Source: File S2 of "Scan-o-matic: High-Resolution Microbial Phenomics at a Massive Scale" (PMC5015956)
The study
The authors grow ordered arrays of baker's yeast (Saccharomyces cerevisiae) colonies on agar plates at 30 °C, image them repeatedly on desktop scanners by transmitted light, and convert pixel values to cell numbers to obtain a growth curve for each colony.

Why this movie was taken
It is one of three animations linking colony images to growth curves. Left: grayscale image of one colony position, with axes in pixels; darker means less light transmitted. Scans are 600 dpi, so one pixel is about 0.04 mm (calculated). The heading gives the position (1, 13, 15), probably plate, row and column, and the time. Right: estimated population size in cells (log2 axis) against time in hours. The whole curve is drawn from the first frame; green shading probably marks elapsed time. No label explains the small mark above the colony. 217 frames, 0 to 72 h, about 20 min apart. No stain or fluorescent marker. Strain and medium are not stated for this file.

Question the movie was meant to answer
How does the colony's appearance in the scans relate to its estimated population size over time?

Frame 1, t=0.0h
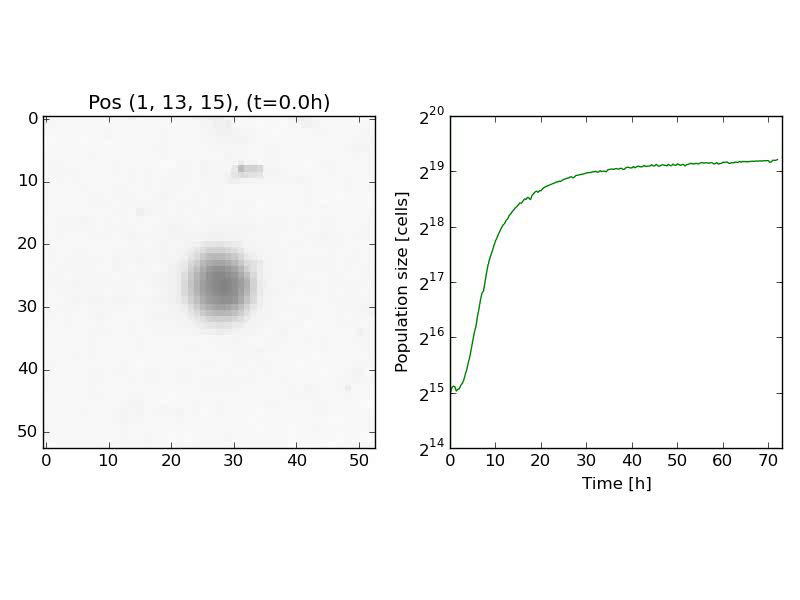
The system is a single patch of budding yeast on agar, a population of immobile cells that grows when mothers bud off daughters and pushes outward and upward as they pile up. Nutrients reach it by diffusion through the agar, so in yeast colonies generally, growth is near-exponential at first, then slows as local glucose and other nutrients run down and buried cells are starved. Cells scatter and absorb the scanner's light, so darkness reports how much cell material lies in the light path, and the experiment asks whether calibrated darkness can follow population size.

At 0 h the patch already holds about 2^15 (roughly 33,000) cells, so this is a deposited inoculum, probably pinned from a preculture, rather than a colony founded by one cell. It spans about 0.5 mm, enough for roughly 10,000 yeast-sized cells in one layer, so the cells are probably already stacked a few deep. The darker centre fits a thicker middle, though scanner blur also softens the rim. The pre-drawn curve stays nearly flat for about the first 2 h, consistent with a lag while cells retool ribosomes and metabolism for fresh medium before resuming division. The small mark nearby cannot be identified as yeast from this frame.

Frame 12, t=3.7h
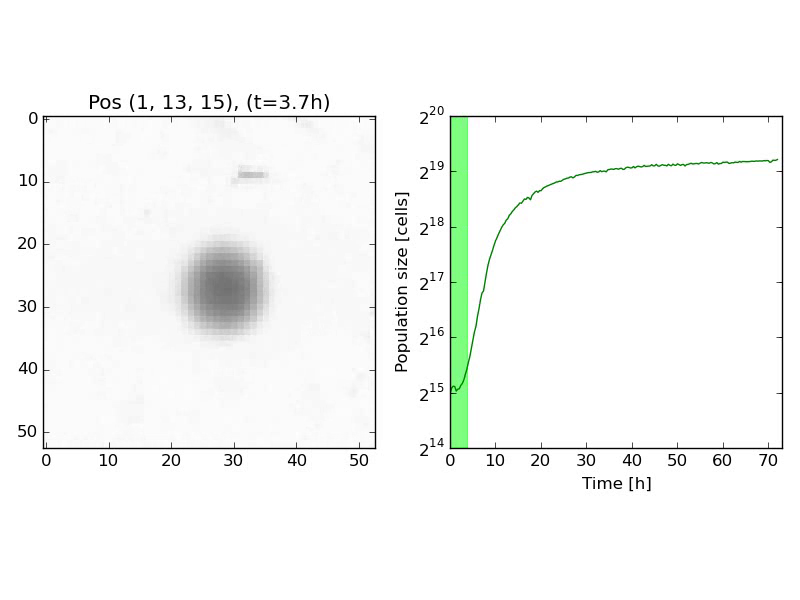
The yeast leave their lag and begin building cell mass. For the first 1.5 h or so the patch barely changes. By about 2 h it has widened slightly while its centre is no darker, so the first change is sideways: young growth at the rim or simply the deposited cells settling. After that the centre darkens too, and by 3.7 h the patch is about 0.6 mm across. The curve turns upward near 2 h and reaches about 2^15.5, roughly 1.4 times the starting number. Summed darkness rises somewhat sooner and further, by nearly a fifth at 2 h and three-quarters at 3.7 h, so the lag may be a little shorter than the curve suggests.

The delay followed by acceleration probably reflects cells resuming growth at different times. In yeast generally, nutrient signalling through TORC1 and PKA drives ribosome production, and cells must grow before passing Start and budding. Some of the early darkening could therefore be larger cells and unseparated buds rather than new cells, which light transmission cannot tell apart.

From 2 h cells are probably piling upward as well as pushing outward, with no visible sign yet of nutrient limitation. The nearby mark has not grown, making a growing microcolony unlikely.

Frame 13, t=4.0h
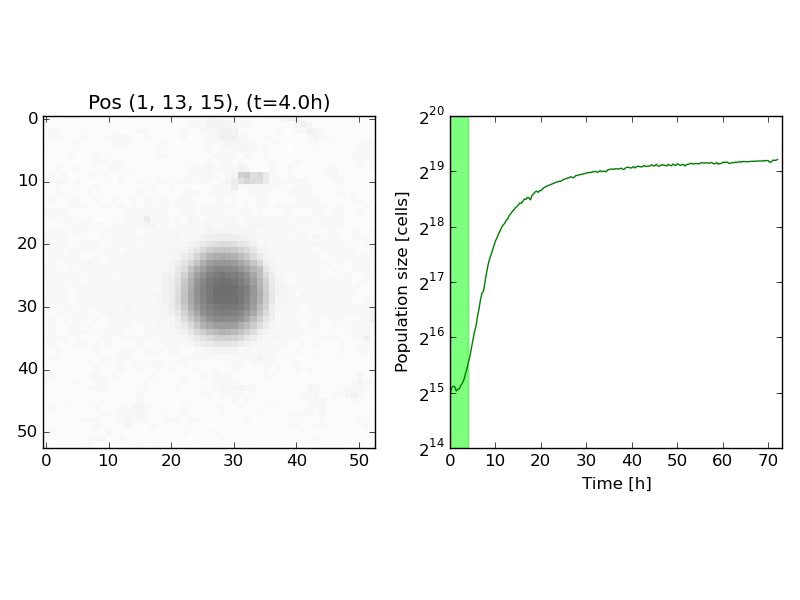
The yeast are accelerating out of lag into fast growth, and even one 20-minute step adds measurable cell material. The outline looks nearly the same by eye, about 0.6 mm across, but the core is slightly darker and the summed darkness of the patch is about 10% higher, continuing a scan-by-scan rise of similar size over the past hour. The curve is steepening here and reaches about 2^15.6, nearly 1.5 times the inoculum.

That step is what vigorous budding should give. At a doubling time of a little over 2 h, close to the fastest the curve shows, a population gains about 10% per scan, and even if all of it went into spreading, the patch would widen by only about 5%, less than one pixel. Because both width and darkness rise, some of the gain is probably outward and some upward. Probably more cells have now passed Start while nutrients still reach most of the shallow stack.

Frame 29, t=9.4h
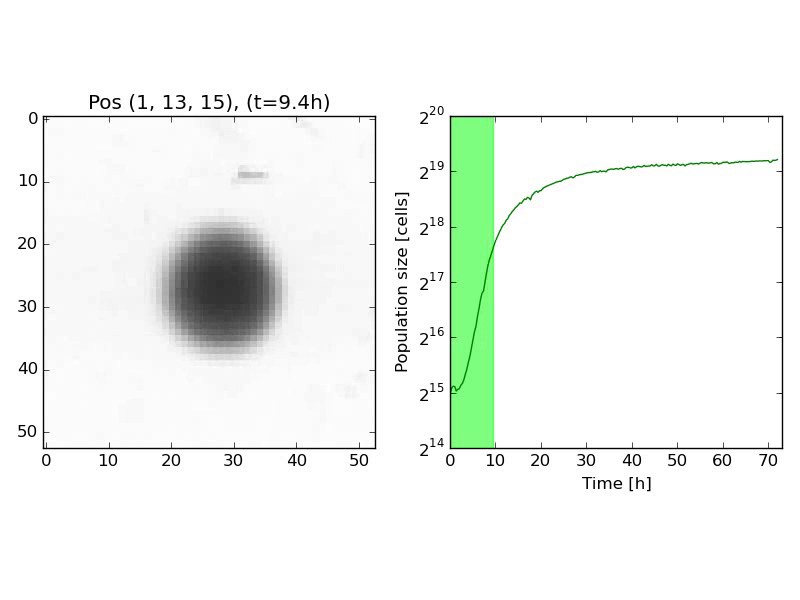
The yeast pass through their fastest growth and begin to slow near the end. The curve rises from about 2^15.6 to 2^17.65, roughly a fourfold gain to 200,000 cells, doubling about every 2.3 to 2.7 h until around 8 h and about every 4 h by 9.4 h. Net gain peaks near 37,000 cells per hour at 8 to 9 h.

The colony widens steadily from about 0.6 to nearly 0.9 mm, its margin advancing about 25 µm per hour. Area roughly doubles, so average cell material per area also roughly doubles. Daughters are therefore piling upward about as much as they push the margin outward, which the darkening centre supports; the average stack has probably gone from about four to eight cells deep.

In yeast generally, sugar is mostly fermented during such fast growth. A stack this shallow, some 40 µm, is unlikely to starve its own top layers: in packed yeast monolayers supplied from one side with 2% glucose, growing cells extended about 400 µm from the source (PMC6624017). Early slowing more probably reflects falling supply from the agar, some other limiting nutrient, accumulating products or a limit of this strain. The frames cannot show which cells are dividing.

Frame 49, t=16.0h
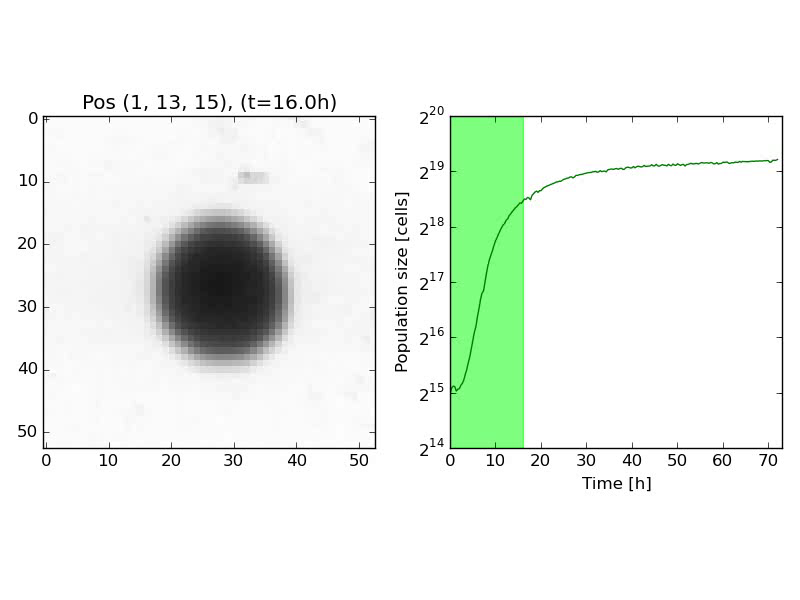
The yeast keep adding cells but move well out of fast growth. The curve climbs only from about 2^17.65 to 2^18.5, roughly 205,000 to 365,000 cells, and the doubling time stretches to around 15 h or more by the end. Net gain falls even in absolute terms, from about 36,000 cells per hour to about 15,000, so a larger colony is producing fewer new cells: many must have slowed or stopped dividing.

Spread slows too. The colony widens from nearly 0.9 to just over 1.0 mm, its margin advancing about 12 µm, two or three cell widths, per hour, half its earlier pace. Area grows by about 40% while cells increase by nearly 80%, and the core keeps darkening, so the average stack has probably deepened to around ten cells.

Glucose or another nutrient may be falling in the agar beneath, perhaps partly through neighbouring colonies; nothing here measures it. In yeast generally, falling glucose lowers PKA and TORC1 signalling, delays Start and shifts cells toward respiring ethanol, but transmitted light cannot show that switch.

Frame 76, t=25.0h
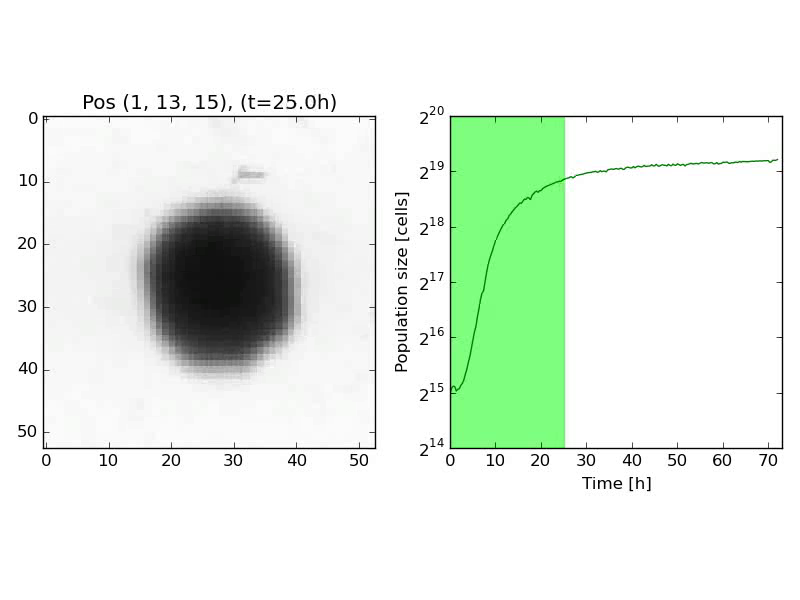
The yeast shift toward slow, mainly outward growth. The curve rises from about 2^18.5 to 2^18.9, roughly 365,000 to 480,000 cells, with net gain falling to about 10,000 cells per hour and doubling time reaching 30 h or more by the end. Yet the margin keeps advancing 7 to 8 µm per hour, widening the colony from just over 1.0 to nearly 1.2 mm. Area and cell number both grow by about 30%, so average depth hardly rises, although the core still darkens slightly.

This fits continued budding at the rim while most interior cells approach quiescence, as reported for other yeast colonies, where the slow phase is driven mainly by peripheral cells (PMC11058853); spreading of existing cells could contribute. The outline becomes less even, one side bulging and another flattened: over these 9 h the margin advances about 90 µm in some directions and only about 40 µm in others.

In yeast generally, respiration of accumulated ethanol supports such slow growth. The brief dip near 17.5 h is too small and quickly reversed to be read as a diauxic pause; it is probably measurement noise.

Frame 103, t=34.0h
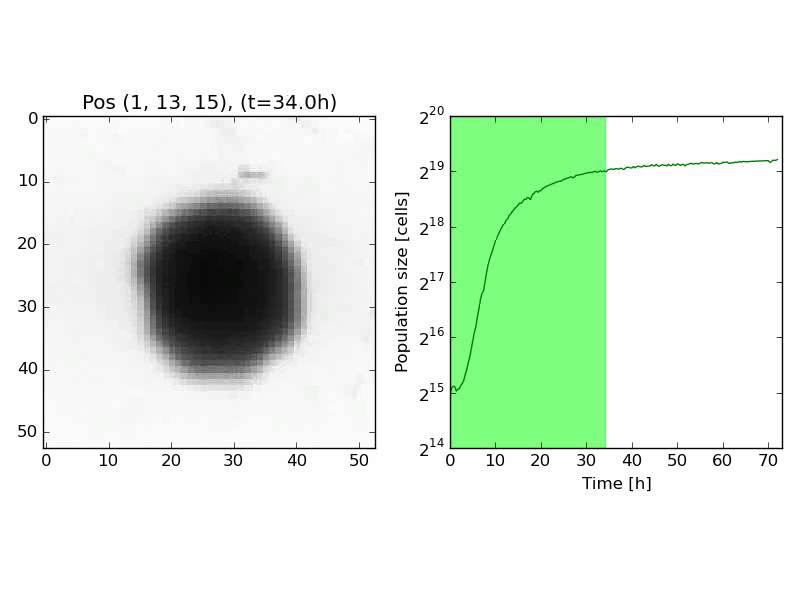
The yeast approach a plateau, with most cells probably entering quiescence and only a small net gain remaining. The curve rises from about 2^18.9 to 2^19.0, roughly 480,000 to 530,000 cells. That is only about 10% in 9 h, or 5,000 to 6,000 cells per hour, and the rise is slower still after about 30 h.

The colony widens by about 7 to 8%, to nearly 1.3 mm, the margin advancing about 4 µm per hour. Area grows by about 15%, slightly more than cell number, so the stack is no longer deepening and may be relaxing outward a little. The small lobe on one flank becomes more distinct from about 28 h, with an indentation beside it, so the rim does not advance evenly. Local moisture, agar texture or an uneven initial deposit could cause this; nothing here shows a mutant sector.

Yeast entering quiescence fill with glycogen and trehalose and fortify their walls, and these cells scatter more light (PMC4528334). The slight core darkening may therefore not be new cells, and with the core nearly opaque, small gains there are hard to resolve.

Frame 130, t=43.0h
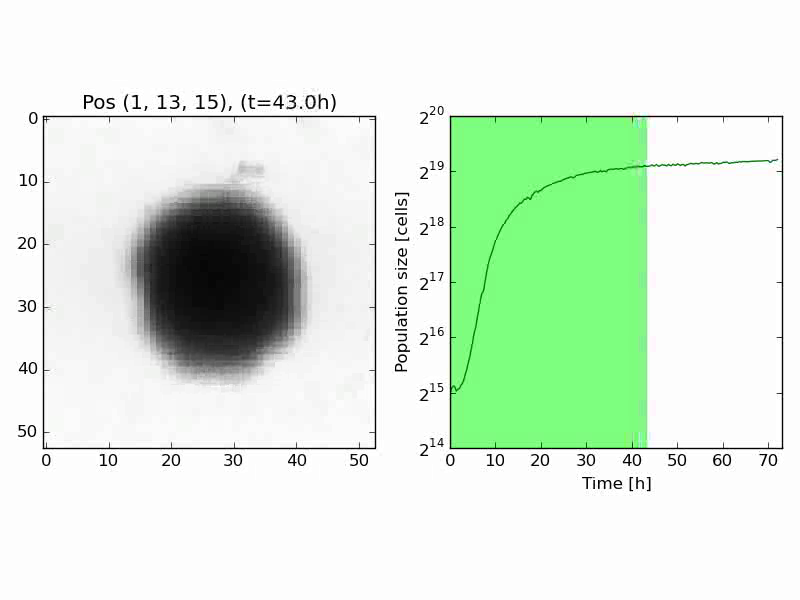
The colony is now close to stationary: most of its yeast have probably stopped dividing, and only a slow net gain remains. The curve rises from about 2^19.0 to 2^19.1, roughly 530,000 to 565,000 cells. That is about 6% in 9 h, an apparent doubling time of around 100 h, and the population stands at about four doublings above the inoculum.

The margin looks still, and the flank lobe keeps its form, but the average radius gains about 10 µm, a little over 1 µm per hour, and area rises by 3 to 5%. Most of the estimated gain is therefore matched by spreading, as it would be if a few rim cells still budded, although a mound that relaxes outward could look the same.

A small dividing fraction could be living on residual ethanol or on nutrients diffusing in from farther agar. Changes in wall properties or agar drying could also contribute to such a small rise. Nothing suggests substantial loss of cell material, but intact dead cells also block light, so the plateau says nothing about viability.

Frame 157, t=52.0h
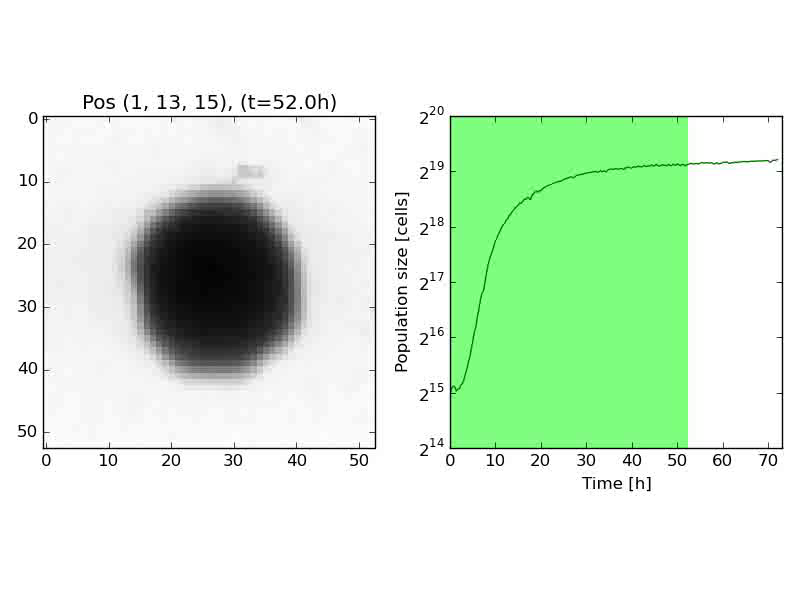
The colony holds near its plateau, with no loss of cell material and only slight growth. The curve creeps from about 2^19.11 to 2^19.13, perhaps 2% in 9 h, little more than the wobble between neighbouring scans. Area rises by a similar 1 to 2%. The small advance is lopsided: the flank carrying the lobe moves out by about 20 µm, partly filling the indentation beside the lobe, while the opposite flank does not advance. This is at the limit of what these scans resolve.

Any net division is therefore very slow, with an apparent doubling time of several hundred hours. The curve shows no second rise, so the cells are probably not drawing on a large new carbon supply for division. A few rim cells could still bud on nutrients diffusing from farther away, or the mound could be settling outward on one side.

In yeast generally, quiescent cells spend stored carbohydrate and lipid on maintenance and can recycle their own components by autophagy. Such activity could continue here without changing transmitted light, so near-stable biomass does not mean inactive cells.

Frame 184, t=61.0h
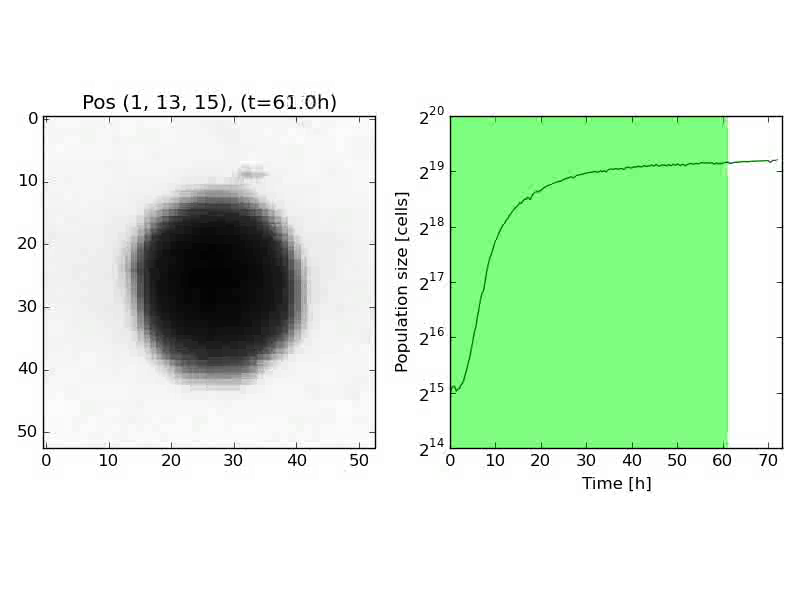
The colony stays on its plateau, with no general renewal of growth and no visible loss of cell material. The curve edges from about 2^19.13 to 2^19.17, roughly 2% in 9 h. If that rise is real, it means about 1,500 net new cells per hour, against about 37,000 near the peak, despite a far larger population. Area increases by 2 to 4%, again on one side: the lobed flank creeps out by 10 to 20 µm and the opposite margin stays put.

The slow advance could be rim cells still budding where conditions are locally better, or cells slumping outward; scans cannot separate these. It is far too slow and shallow to indicate a vigorous new subpopulation.

Nor does a net balance prove that the other cells are idle. In yeast generally, some starved cells die and lyse, and the nutrients they release can support survivors. Slow turnover of this kind could be hidden here, because transmitted light reports only the sum of gains and losses. The simpler reading is that most cells remain quiescent, using what is left for maintenance rather than division.

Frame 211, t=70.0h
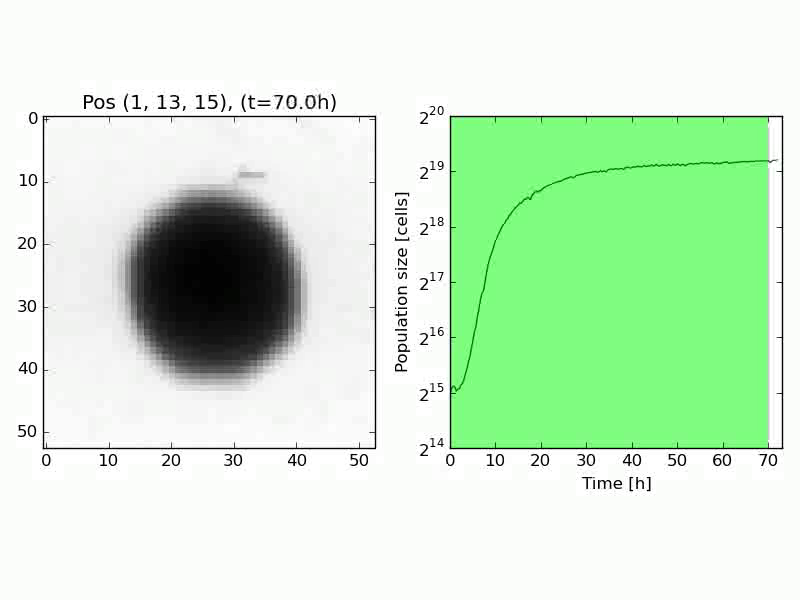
The colony remains nearly stationary, with no resumed fast growth and no net breakdown. The curve moves from about 2^19.17 to 2^19.2, perhaps 2 to 3% in 9 h, ending near 600,000 cells, and area rises by about the same amount. The flank lobe is losing its distinctness: the indentation beside it fills as the margin there advances by about 25 to 35 µm, so that side becomes rounder, while the opposite flank does not move. Rim cells budding in the recess or cells settling into it would look alike. The core is at most marginally darker, too little to separate new cells from drying or wall changes. The small dip just after 70 h recovers within a scan or two, far too fast for regrowth after real cell loss, so it is probably measurement noise.

The population has gained only about four doublings, most of them in the first 16 h. Nutrients reaching this spot, perhaps shared with neighbouring colonies, may have set its final size, but strain or medium could also limit it. In yeast generally, quiescent cells can re-enter the cycle when fed, so this halt need not be permanent; testing that would require transfer to fresh medium.

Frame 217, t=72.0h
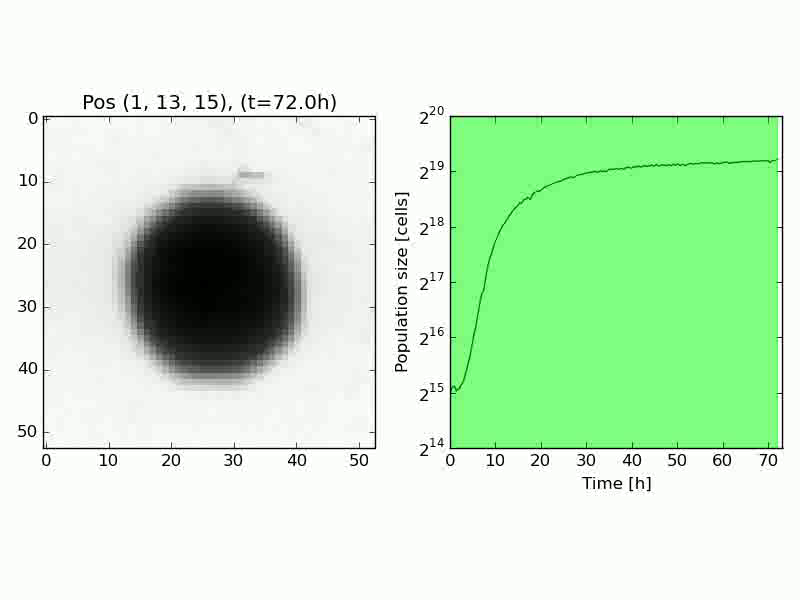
The colony ends the recording close to stationary. Its now rounder margin stays in place through the last 2 h, and the curve finishes near 2^19.2, about 600,000 cells, with a final uptick no larger than the usual scan noise. The slightly greyer surroundings in the last frame are an image-level change, not material released by the yeast.

Over 72 h the population grew roughly 18-fold and its area six- to ninefold, depending on where the blurred rim is drawn, so the average stack became two to three times deeper. Nearly all the deepening came before 16 h; since then cells and area have both risen by about 60 to 75%. Outline alone would miss about a quarter to a third of the four doublings; darkness supplies the rest, through calibration because the core is almost opaque. The curve is calculated from these same scans, so agreement between them is not independent proof.

The sequence of lag, fast budding and long slowdown probably ends in quiescence. Nutrient depletion would fit, but a colony in a companion movie, with a similar-sized field, reached nearly 7 million cells. Unless its medium was richer, 600,000 cells should not exhaust a spot, so a poor or stressful medium or a strain limit is as plausible.

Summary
Immobile yeast cells bud into a mound fed by nutrients diffusing through the agar. About 33,000 deposited cells lag for up to 2 h, then enter fast growth, doubling every 2.3 to 2.7 h until about 8 h. By 9.4 h they have reached about 200,000 cells and spread from about 0.5 to nearly 0.9 mm while piling deeper.

Growth then slows: doubling takes about 15 h by 16 h and over 30 h by 25 h. The stack deepens until about 16 h; after that, gain in cells and gain in area nearly match, so the colony grows by spreading. From about 34 h the population nears a plateau, rising only from about 530,000 to 600,000 cells by 72 h, while one flank still creeps outward. Most cells have probably become quiescent, although neither nutrients nor cell state was measured. Overall the population grew about 18-fold and its area six- to ninefold, so the average stack became two to three times deeper.

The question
The movie answers this partly. As estimated population rises, the colony first widens and darkens, then mainly widens. From 0 to 9.4 h both changes are obvious and match the steep curve; by 34 h the colony is larger with a nearly black core. From 34 to 72 h little changes by eye, but area grows by about 11 to 12%, close to the 14% rise in estimated cells. Area alone misses a quarter to a third of the doublings because cells also stack, mostly before 16 h, and darkness must supply the rest. Near-opacity makes late core differences hard to see. The curve is calculated from these scans, so their agreement cannot validate cell numbers; independent counts would be needed. Nor can darkness separate living from dead cells.

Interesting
1. Growth slows by about 9 h, before three doublings are complete, and stops near 600,000 cells. Glucose shortage within so shallow a stack is unlikely, since in packed yeast monolayers growing cells extend about 400 µm from 2% glucose (PMC6624017). A colony in a companion movie passes 600,000 cells by about 8 h and ends near 7 million, so spot exhaustion is doubtful unless the media differ. Neighbour competition is possible: in the whole-plate movie, edge positions end higher than interior ones, though its scale is unlabelled. The slowing is clear, its cause open. Vary glucose, empty neighbouring positions, and compare a reference strain on the same plate.

2. The margin advances unevenly. From 34 to about 70 h the lobed flank moves out by 50 to 90 µm, filling the recess beside the lobe, while the opposite flank scarcely moves. Rim budding or slumping could do this. The asymmetry is fairly secure over the whole period, though each 9 h step is near the scan limit. Replicate colonies under a microscope, with a label for dividing cells, would separate the two.

3. Estimated cell number still creeps up by about 14% between 34 and 72 h. The matching rise in area favours slow spreading, probably including rim division, over core darkening alone, but settling, denser walls or drying could contribute. Compare cell counts, viability and budding at both times, alongside colonies arrested with a translation inhibitor.

